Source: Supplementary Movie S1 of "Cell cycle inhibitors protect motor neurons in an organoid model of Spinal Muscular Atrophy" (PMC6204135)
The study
The authors grow three-dimensional spinal organoids from human induced pluripotent stem cells (iPSCs), from healthy donors and from patients with Spinal Muscular Atrophy, to study how motor neurons form and survive.

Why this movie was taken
It belongs to the characterisation of the organoids. An organoid was placed in co-culture with mouse C2C12 myotubes (muscle fibres grown in a dish). The iPSC line is not stated for the movie; this part of the paper appears to use the healthy BJ-iPS line. Single panel, greyscale transmitted light (it looks like phase contrast), with no fluorescent marker. Thin white arrows are drawn on the frames; their meaning is not explained. The scale bar at lower right has a label too small to read reliably. Frame interval, total duration and day of co-culture are not given, and no clock is printed.

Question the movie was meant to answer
How do the myotubes behave when cultured with a spinal organoid, and is there any movement, and where?

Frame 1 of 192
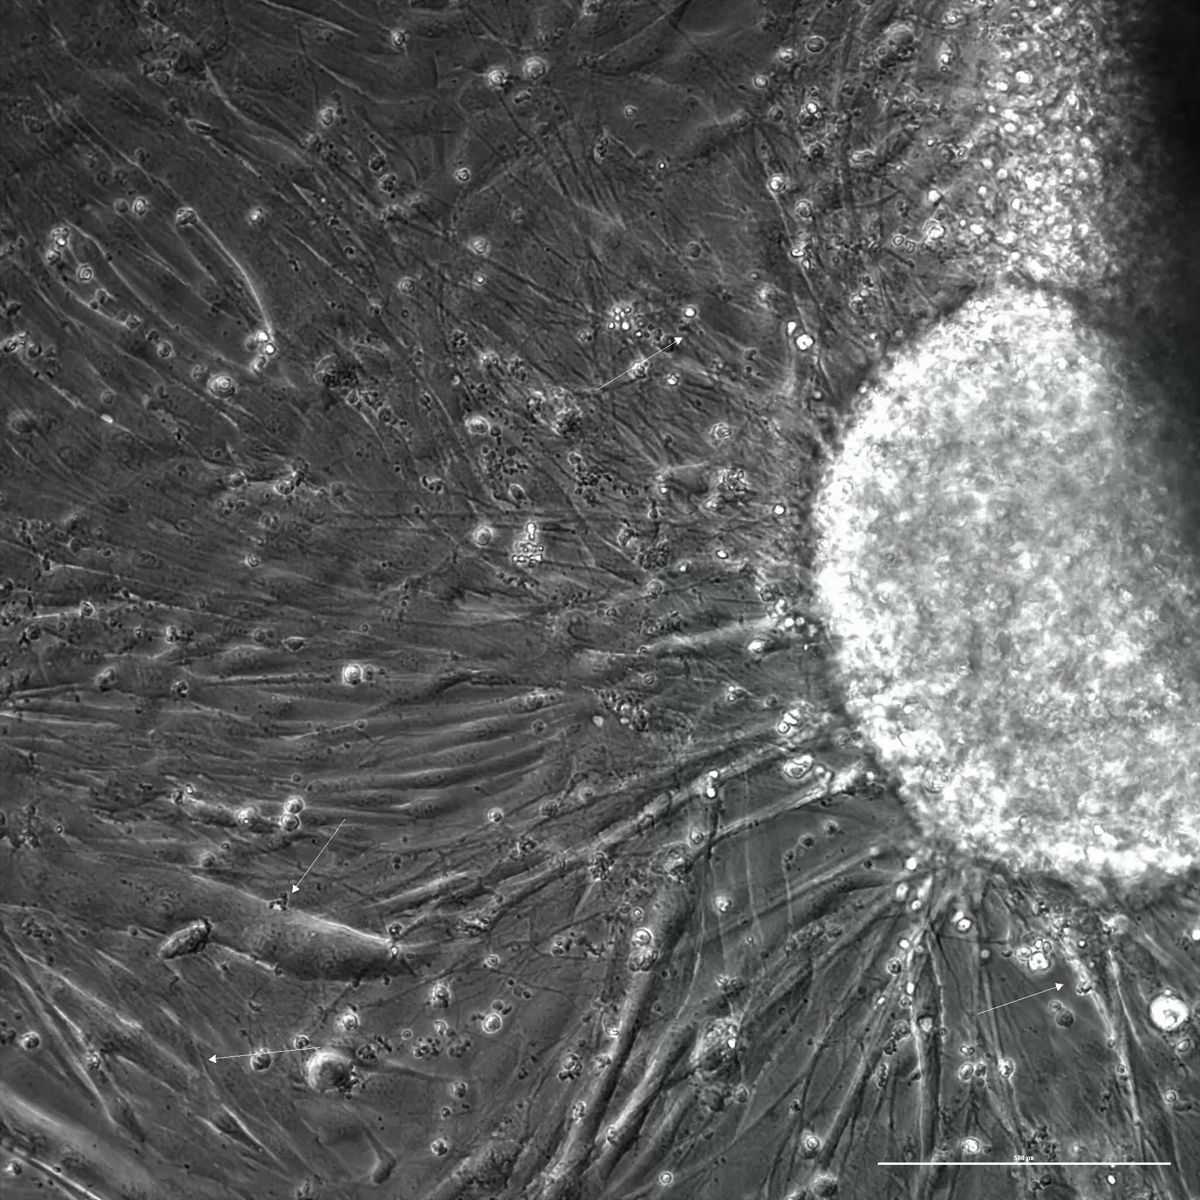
The spinal organoid, a compact ball of human iPSC-derived neural tissue too thick to see through, sits on a bed of mouse C2C12 muscle cells. C2C12 myoblasts fuse into long multinucleate myotubes that assemble sarcomeres. In established neuromuscular co-cultures, motor axons grow out and release acetylcholine onto muscle receptors; the resulting depolarisation releases calcium from the sarcoplasmic reticulum, and actin and myosin shorten the fibre. Mature C2C12 myotubes can also twitch spontaneously, so movement alone would not prove innervation; that would need a receptor blocker, synaptic markers or a muscle-only control.

In this frame, elongated cells and bundles fan out from the organoid's lower margin and run through the surrounding layer. The thick, smooth ones are probably myotubes, including one very broad fibre well away from the organoid; the finer strands could be neurites, glia or unfused muscle cells, which phase contrast cannot separate. The radial order suggests that the organoid's outgrowth or its pull on the layer aligns cells nearby. Rounded, refractile cells and debris lie scattered on top, probably dying or detached cells, though the layer remains largely attached. A single frame cannot show contraction; the arrows probably mark places to watch, both beside the organoid and far from it.

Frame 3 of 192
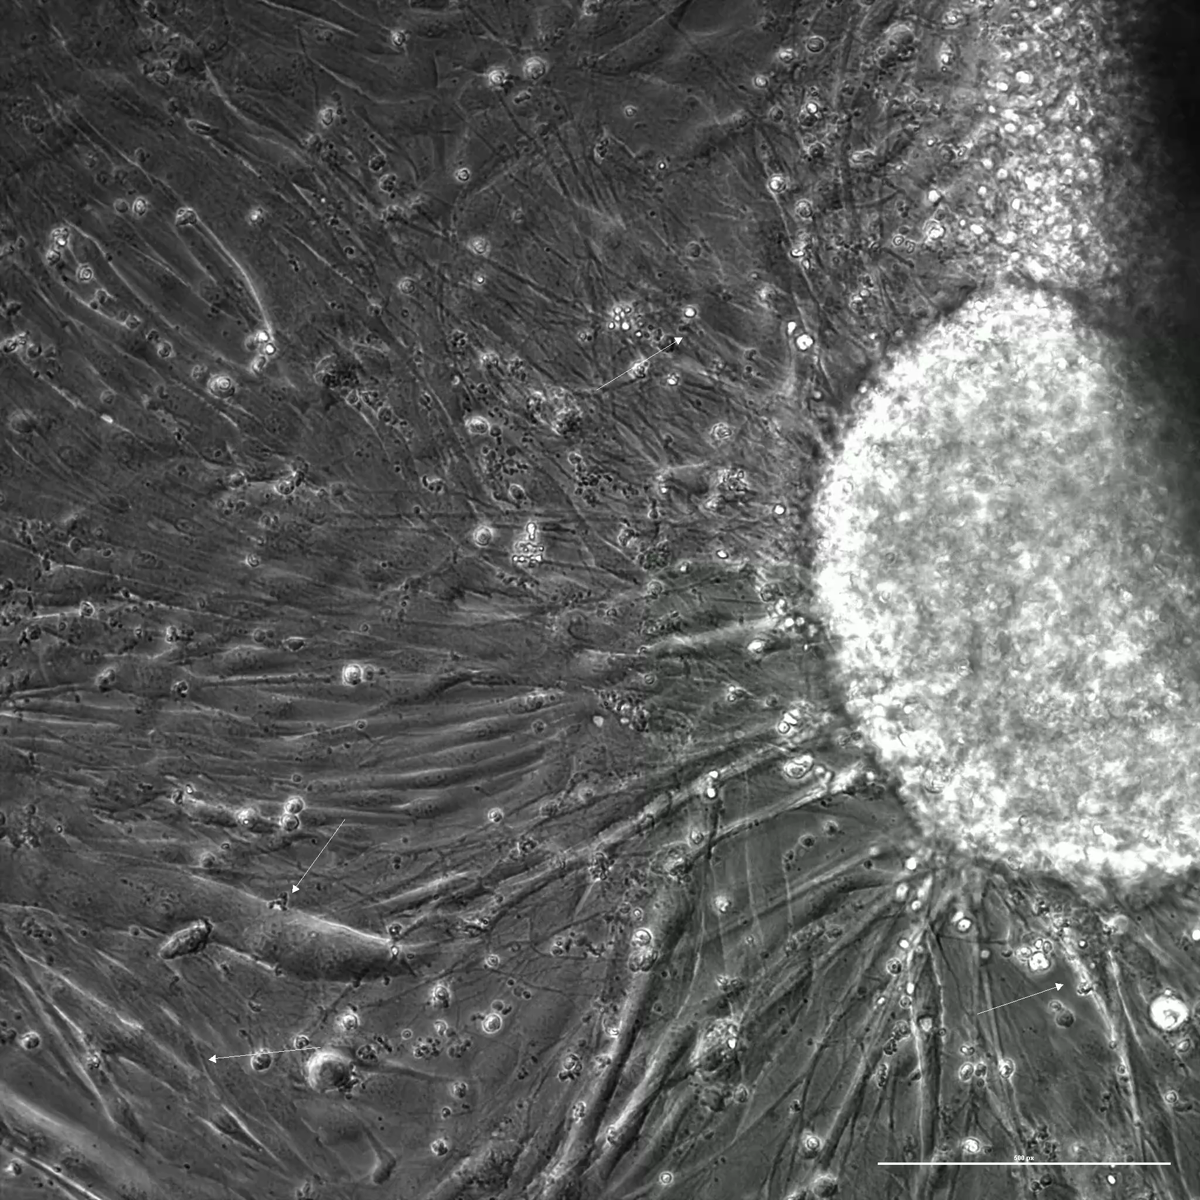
The muscle layer is already contracting in these first three frames. At frame 2 the rounded cells strung along thin strands by the organoid's upper flank are pulled by about a tenth of a cell width, and by frame 3 they are back. Meanwhile the lower border and blunt end of the broad distant myotube, the slender parallel fibres near it and the arrow-marked strand in the lower fan start frame 1 slightly displaced and settle back by frame 3, as fibres caught while relaxing would.

So fast a pull and full return fits a twitch: calcium leaves the sarcoplasmic reticulum, myosin pulls on actin, then calcium is pumped back and the stretched surroundings recoil. Cell crawling would be slower and would leave an offset. The open muscle between these sites does not shift, so the stage is not moving. By frame 3 all these fibres are relaxed. One twitch per site says nothing yet about whether the organoid's motor neurons drive this muscle.

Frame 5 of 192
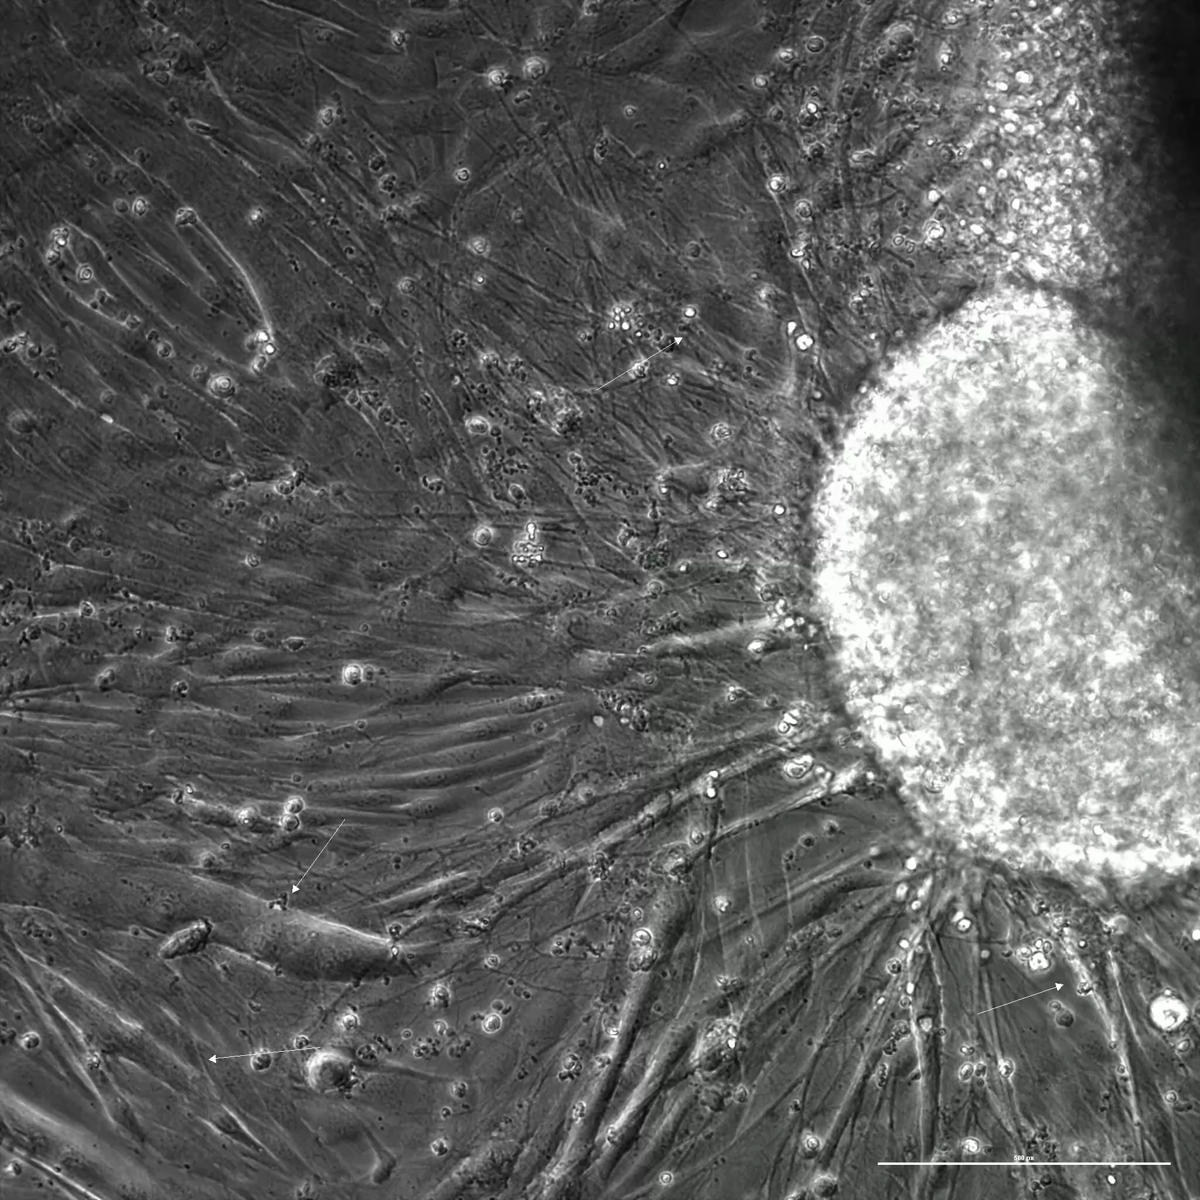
The muscle layer stays relaxed from frame 3 through frame 5, in the pause after its first twitches. The broad myotube away from the organoid, the strands by the organoid's upper flank, the fibres fanning from its lower margin and the cells around the arrow tips keep their positions. The organoid's rim and the strands attached to it also hold still, so no fibre is tugging hard enough on the tissue to shift it. Slight differences in brightness within the organoid come without any displacement of its cells and are no sign of activity.

Full relaxation between twitches means that the fibres clear their calcium and lose cross-bridge tension, with no lasting contracture. Neurons inside the organoid could still be firing, because action potentials cause no shape change that phase contrast would show at this scale; only a muscle response would reveal them here, and none falls in these frames.

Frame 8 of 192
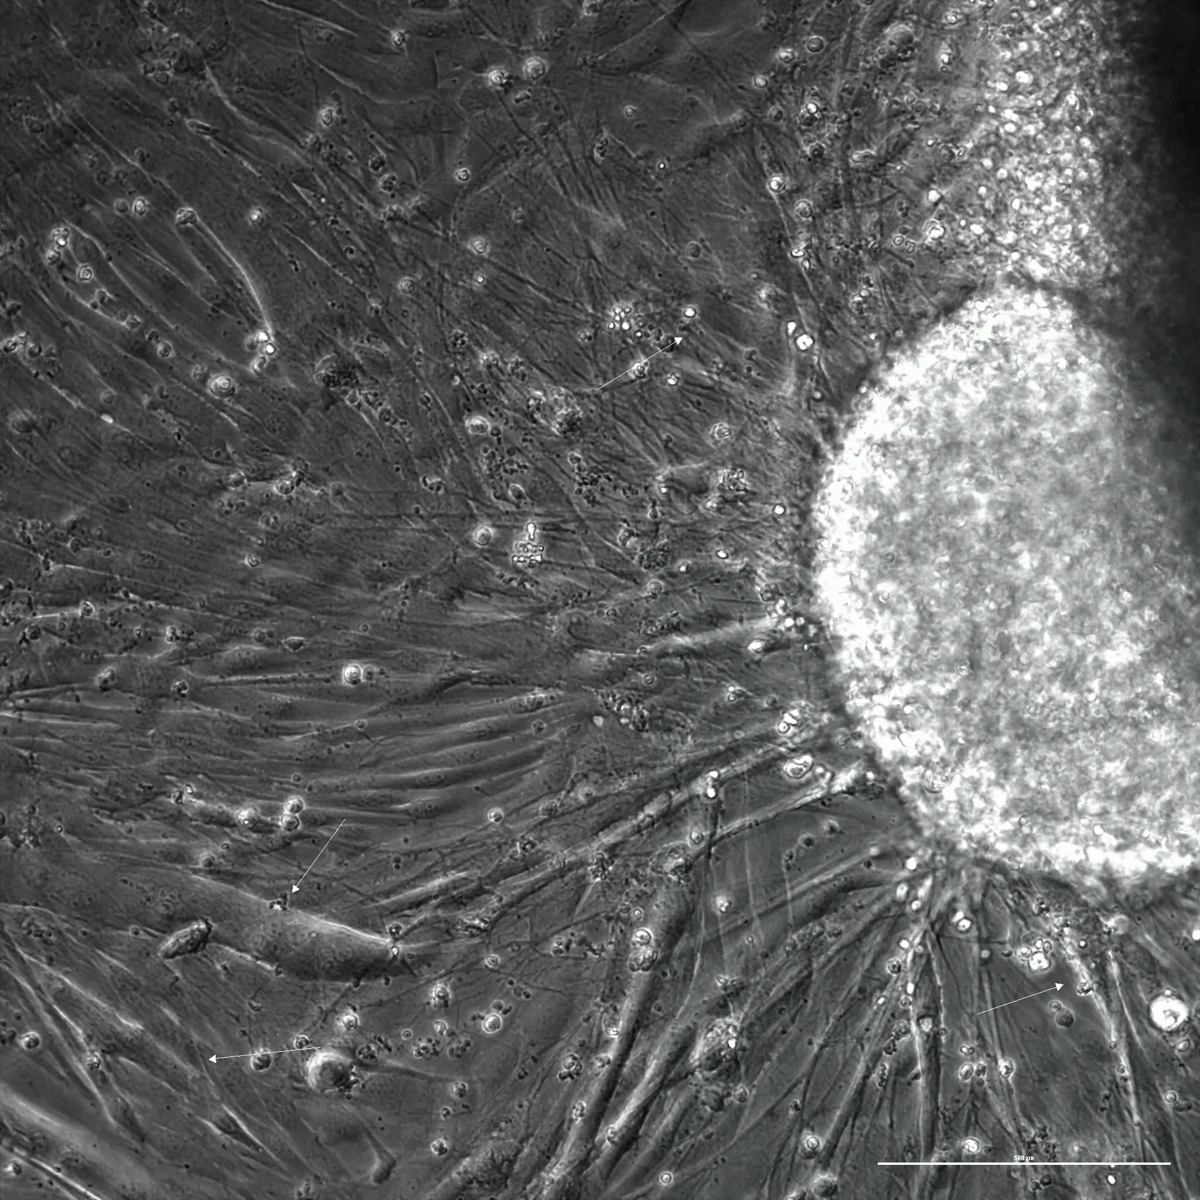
The muscle layer is still relaxed through frame 8. The broad myotube's blunt end and lower border, and the small clump of debris on its upper edge at an arrow tip, hold their positions in every frame since frame 5. The slender parallel fibres beside it, the strands by the organoid's upper flank and those anchored at its lower margin do not move either.

The pause since the first twitches now spans about five frames at every site that moved, longer than the twitches themselves. The fibres are therefore spending most of their time relaxed, with calcium presumably held in the sarcoplasmic reticulum until the next action potential. Neither a nerve-triggered nor a spontaneous contraction was caught in these frames, and the question of innervation stays open.

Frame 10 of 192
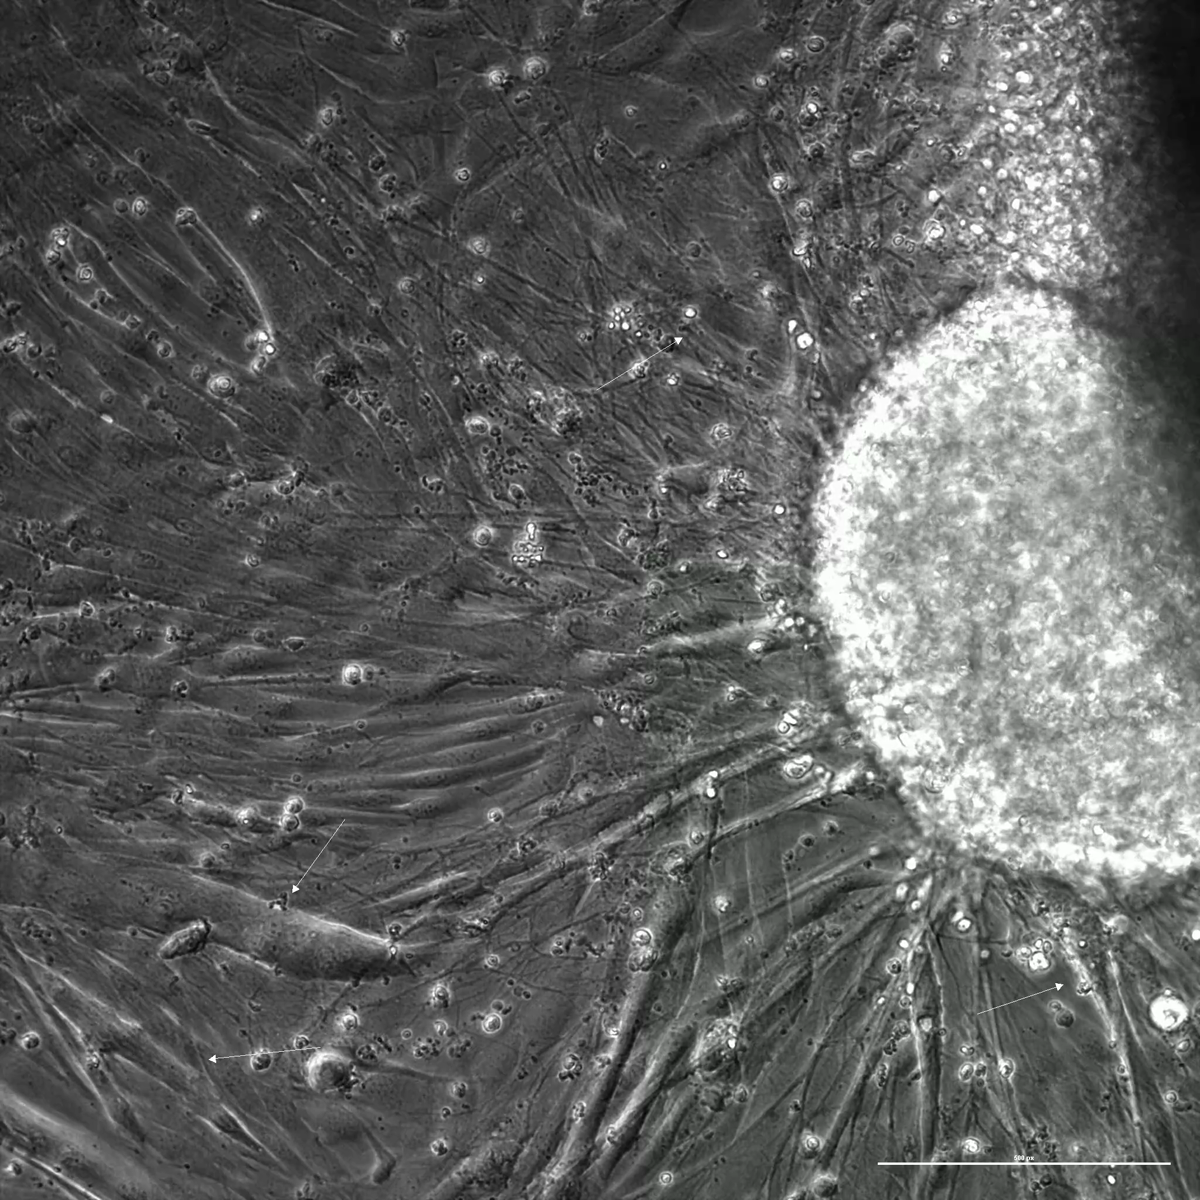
The muscle layer twitches again, at three sites within two frames. The lower border and blunt end of the broad distant myotube, together with the slender parallel fibres near it, start to pull at frame 9 and peak by frame 10; the arrow-marked strand in the lower fan peaks at frame 9. Beside the organoid's upper flank, cells strung along thin strands jump at frame 10 by about a tenth of a cell width. The upper cells move sideways toward the organoid and the lowest slides along its strand away from it, so the strand is not simply drifting but being drawn together.

The organoid's rim follows that pull slightly, so the contracting tissue is mechanically tied to the organoid. Debris along the nearby arrow and the clump on the broad myotube's upper edge stay put, which rules out a stage jolt. Each site has now pulled twice, about eight or nine frames apart, which favours recurrent twitching by actin and myosin over crawling or a slipped attachment. Closeness to the organoid makes nerve drive plausible at the flank, but a spontaneous rhythm would look the same.

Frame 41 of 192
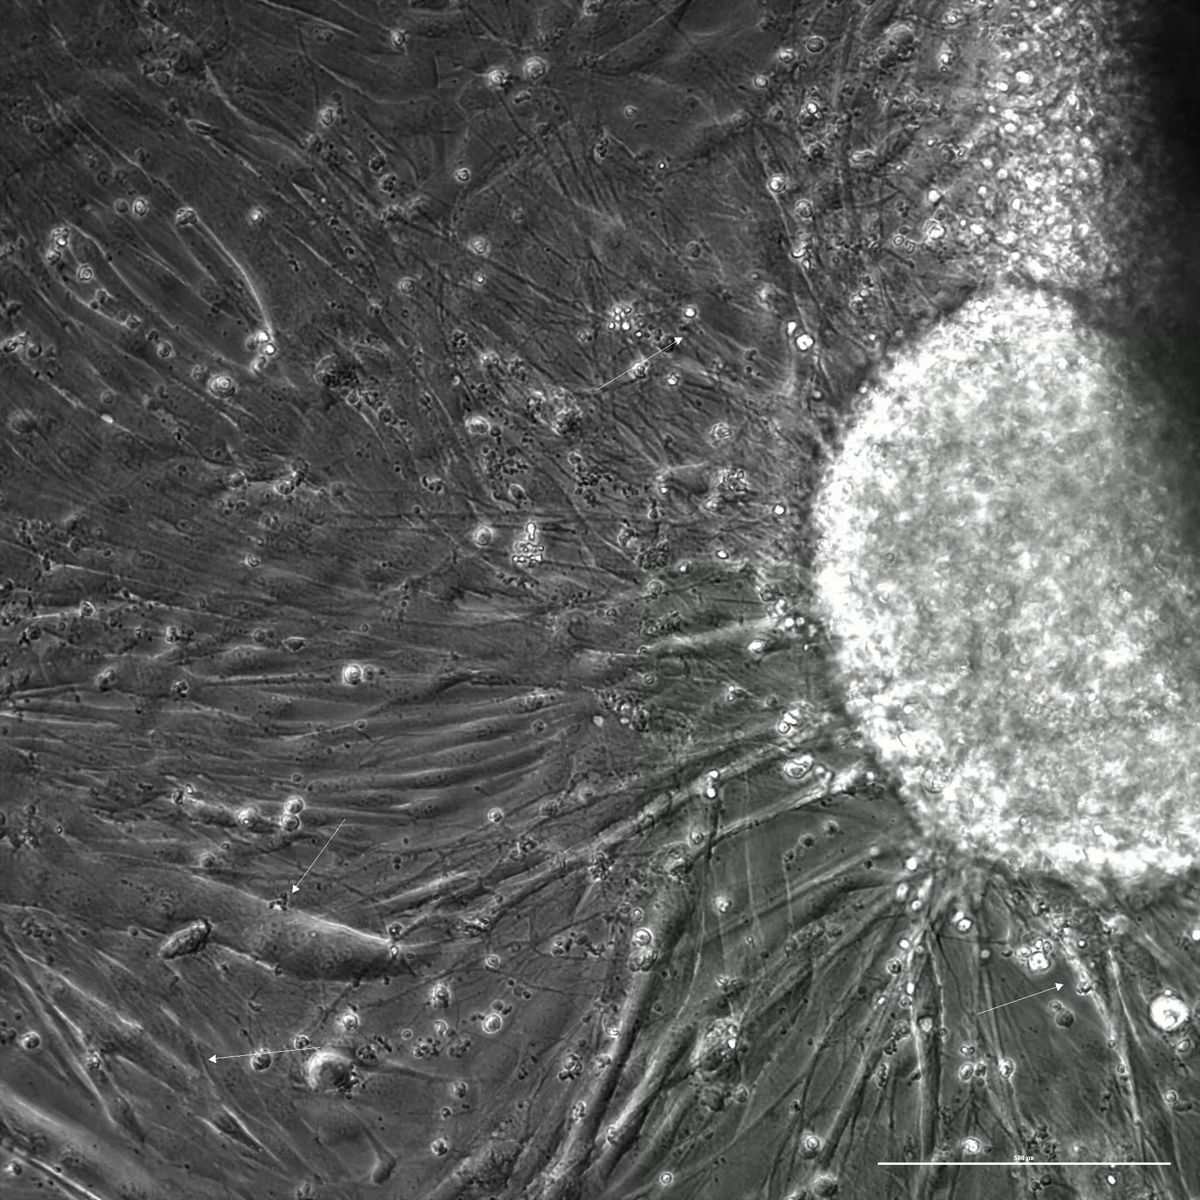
The muscle layer twitches recurrently, and frame 41 catches two sites in action. The arrow-marked strand in the lower fan is pulled, and the broad distant myotube's lower border and the slender fibres near it are beginning to shorten, while the strands by the organoid's upper flank are relaxed. Since frame 10 the flank cells have jumped near frames 20, 29 and 37–38, each time recovering within one to three frames. The broad myotube and slender fibres pull together near frames 20–21 and 31–32 and again now, about every eleven frames. The lower-fan strand pulls near 18, 27, more weakly near 34, and at 41.

These repeated pulls and returns fit calcium release, cross-bridge shortening, calcium reuptake and elastic recoil, and they leave the architecture unchanged. The differing intervals suggest separate pacemakers or separate inputs rather than one signal sweeping the whole dish. The broad myotube and slender fibres share one rhythm, probably through fusion, electrical coupling or a common input, although one could be dragging the other. Motor neuron drive still cannot be told from spontaneous contraction.

